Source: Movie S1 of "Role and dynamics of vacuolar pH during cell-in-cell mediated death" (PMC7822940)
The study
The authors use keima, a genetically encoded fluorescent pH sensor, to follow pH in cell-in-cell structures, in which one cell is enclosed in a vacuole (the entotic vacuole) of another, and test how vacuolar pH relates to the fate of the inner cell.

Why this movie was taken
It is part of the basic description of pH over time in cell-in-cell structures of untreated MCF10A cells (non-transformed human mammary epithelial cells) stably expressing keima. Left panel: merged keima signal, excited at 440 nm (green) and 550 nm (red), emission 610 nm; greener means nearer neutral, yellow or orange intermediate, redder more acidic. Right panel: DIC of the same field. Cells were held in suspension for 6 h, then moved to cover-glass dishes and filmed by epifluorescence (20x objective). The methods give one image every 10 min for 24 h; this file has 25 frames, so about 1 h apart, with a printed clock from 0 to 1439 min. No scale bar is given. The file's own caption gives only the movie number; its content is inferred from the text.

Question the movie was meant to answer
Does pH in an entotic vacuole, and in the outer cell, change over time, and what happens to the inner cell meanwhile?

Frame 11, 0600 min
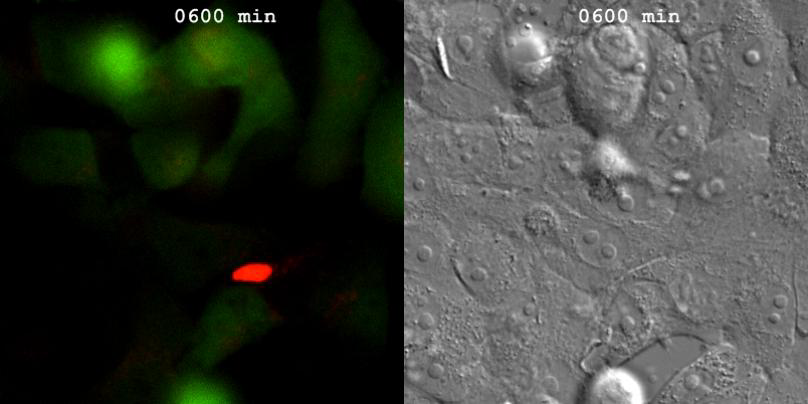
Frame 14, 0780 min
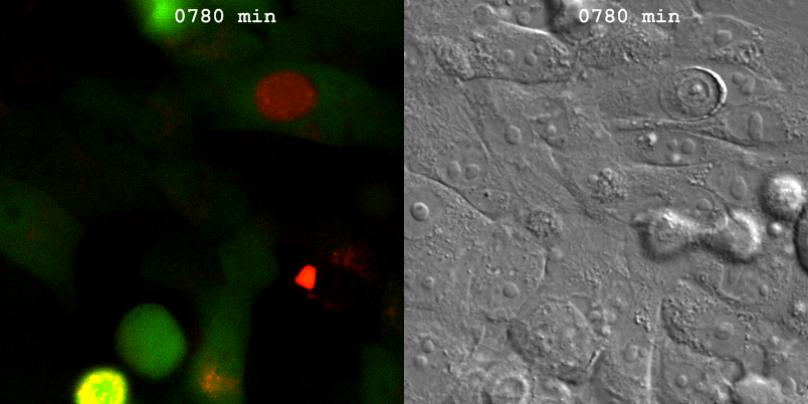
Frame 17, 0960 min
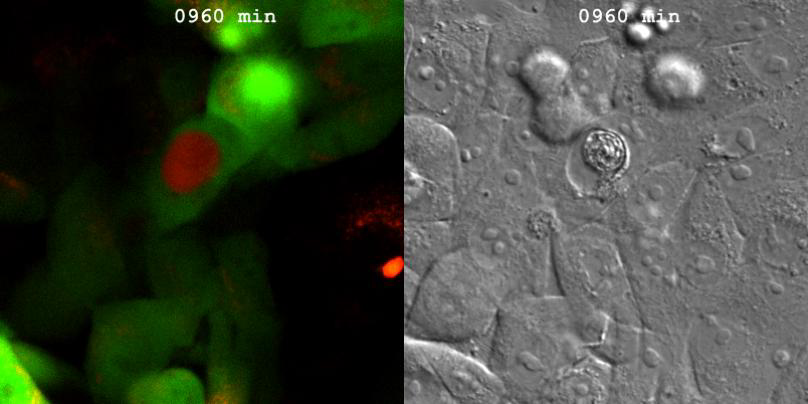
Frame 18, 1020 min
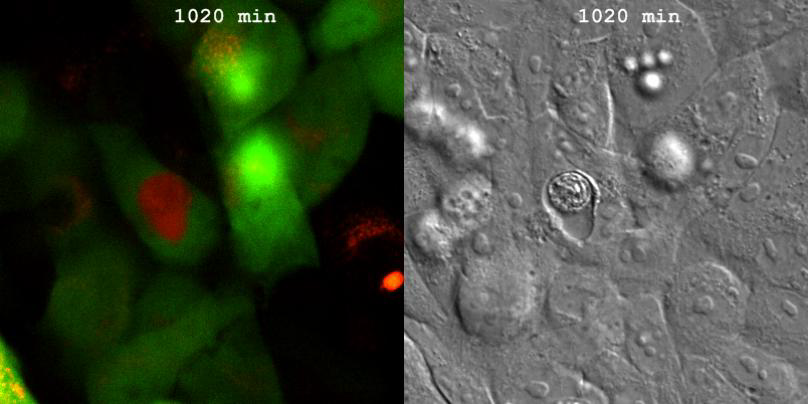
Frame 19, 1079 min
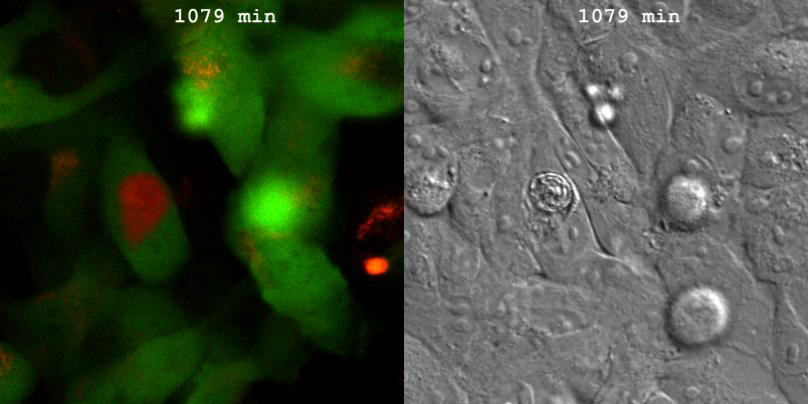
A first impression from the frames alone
Acidic specks first trail in a line from the corpse, then gather around a nearby nucleus. At 600-660 min faint red-weighted specks form a line leading away from the tapered corpse through a keima-dark strip between two brighter cells. At 780 min and after they form brighter clusters, curving around a nucleus by 900-1079 min. In a cell with so little cytosolic keima, corpse-derived sensor carried in vesicles along microtubules to the lysosome region is a reasonable inference. It would make visible how digested entotic contents are redistributed. The specks could instead be a neighbour's own lysosomes, since no budding event is resolved.

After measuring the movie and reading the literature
Acidic specks appear as a swallowed corpse shrinks
In one host cell that makes little or no visible sensor of its own, small acidic specks appeared around the nucleus while the dead cell inside it shrank, which fits, but does not prove, the known parcelling of remains into the host's lysosomes.

When one epithelial cell dies inside another, the host must digest a large corpse. The first reader noticed acidic specks that seem to leave an older corpse and gather around a nucleus.

First, what could not be tested: the material has no host lysosome label, no unlabelled-host mixing, no inhibitor and only hourly frames. Source of the specks, their identity as lysosomes and any directed transport are therefore inferred.

The specks are real, in 1 of 1 keima-dark host with a corpse. Red specks nearby at 60-240 min belong to another, faintly green cell. The host itself shows almost none until 540 min. They then appear at 600-720 min and strengthen from 780 min, integrated red rising from about 5,000 to 28,000, while the corpse shrinks from about 1,000 to 365 pixels (frames 9 to 19). Speck cover in keima-dark area is higher near the corpse than far from it in 9 of 9 frames (0.70-5.35% against 0.00-0.54%).

The trail-then-cluster story is weaker. At 660-720 min the host is elongated and the 'line' runs along its nucleus; when the host spreads, the specks curve round it, mainly opposite the corpse.

Transfer of sensor from corpse to host lysosomes remains the best reading, about 70%. For it: the host has almost no visible keima, specks are absent earlier, and in Movie S4 a second dark host gains red bodies when its apoptotic corpse breaks up. That is a different death form, so the entotic event itself repeats in 0 of 5 other movies; S5 is ambiguous and three cannot test it.

Several measurements go against a simple transfer. The corpse loses most red between frames 10 and 13, when specks gain little; specks gain most between 13 and 15, when the corpse is steady. Corpse area had already fallen 37% without specks. Corpse red is clipped, and the whole picture brightens about two-fold late on. The main rival, the host's own weakly expressed keima collecting in its lysosomes (about 23%), stays open, since a faint corpse-free cell has such specks.

The paper does not discuss the specks in the text read or searched; Figs 2A and S3A follow the other corpse, and Fig. 4B shows the S4-type bodies without analysing dispersal. Its Introduction already states that entotic vacuoles undergo fission and redistribute cargo. The original studies could not be opened. This is at most one more example of a known process; its use is as a hint that keima-negative hosts could reveal corpse-derived lysosomes.

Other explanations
1. The host's own keima, weakly expressed and delivered to its lysosomes by autophagy (about 23%). For: perinuclear red puncta are common in keima-positive and faint cells; the clipped display can hide weak expression; specks rise most when the corpse is stable; a faint corpse-free cell had specks of 4,842-12,248 in frames 2-5. Against: that cell is visibly faint green, whereas this host is near black; no specks in frames 6-8; distant dark areas have few.
2. Specks in an overlapping neighbour (about 5%). For: true in frames 2-5, and partly at frame 11; cells overlap at 780-840 min. Against: DIC borders at 660-720 min and the persistent grouping of corpse, nucleus and arc in frames 12-19.
3. Focus, display gain or compression (about 2%). For: two-fold brightening and visible blocks; a focus change could reveal specks. Against: structured specks in 9 consecutive frames with dark areas as internal control.
Separate point: two-step directed transport is untested; host shape change accounts for the line.

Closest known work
Nearest opened: PMC7822940 (source): states vacuole shrinkage, fission and cargo redistribution as known; does not report these specks. Left as new: only that keima stays visible in specks in a keima-dark host, one entotic case.
Krajcovic et al. 2013, 'mTOR regulates phagosome and entotic vacuole fission' (Mol Biol Cell): NOT opened (a check failed); known from its title in the reference list of PMC9102690 (opened by keyword) and the source's summary. Same process; here the tracer is keima.
Krishna et al. 2016 (Dev Cell): not opened; PMC5601622 (opened) cites it for winners scavenging nutrients of ingested cells.
PMC10023159 (abstract only): engulfed C. elegans exophers break into smaller phagosome-marked vesicles; another system.
PMC10907354 (opened by keyword): no match for fission, PIKfyve, mTORC1 or redistribution.

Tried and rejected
- Specks present from the start in the host: rejected; in frames 2-5 they lie in a separate, faintly green cell.
- Mass balance: specks at 1079 min equal about a quarter of the corpse red lost since frame 9, but the two curves do not match step by step and clipping and pH-dependent brightness make this unsafe.
- 'Trail first, cluster later' as transport: not supported.
- S5 as a repeat: small red bodies exist beside the vacuole from early on with strong brightness changes; onset unclear.
- Small-object counts in S4: objects merge and split (1-17 with no clear trend after break-up); only the jump in total red area is used, and much of it is large corpse fragments.
- The far-area control is not empty: 0.33% at frame 12 and 0.54% at frame 18, partly other cells; it counts area, not corpse-free cells.

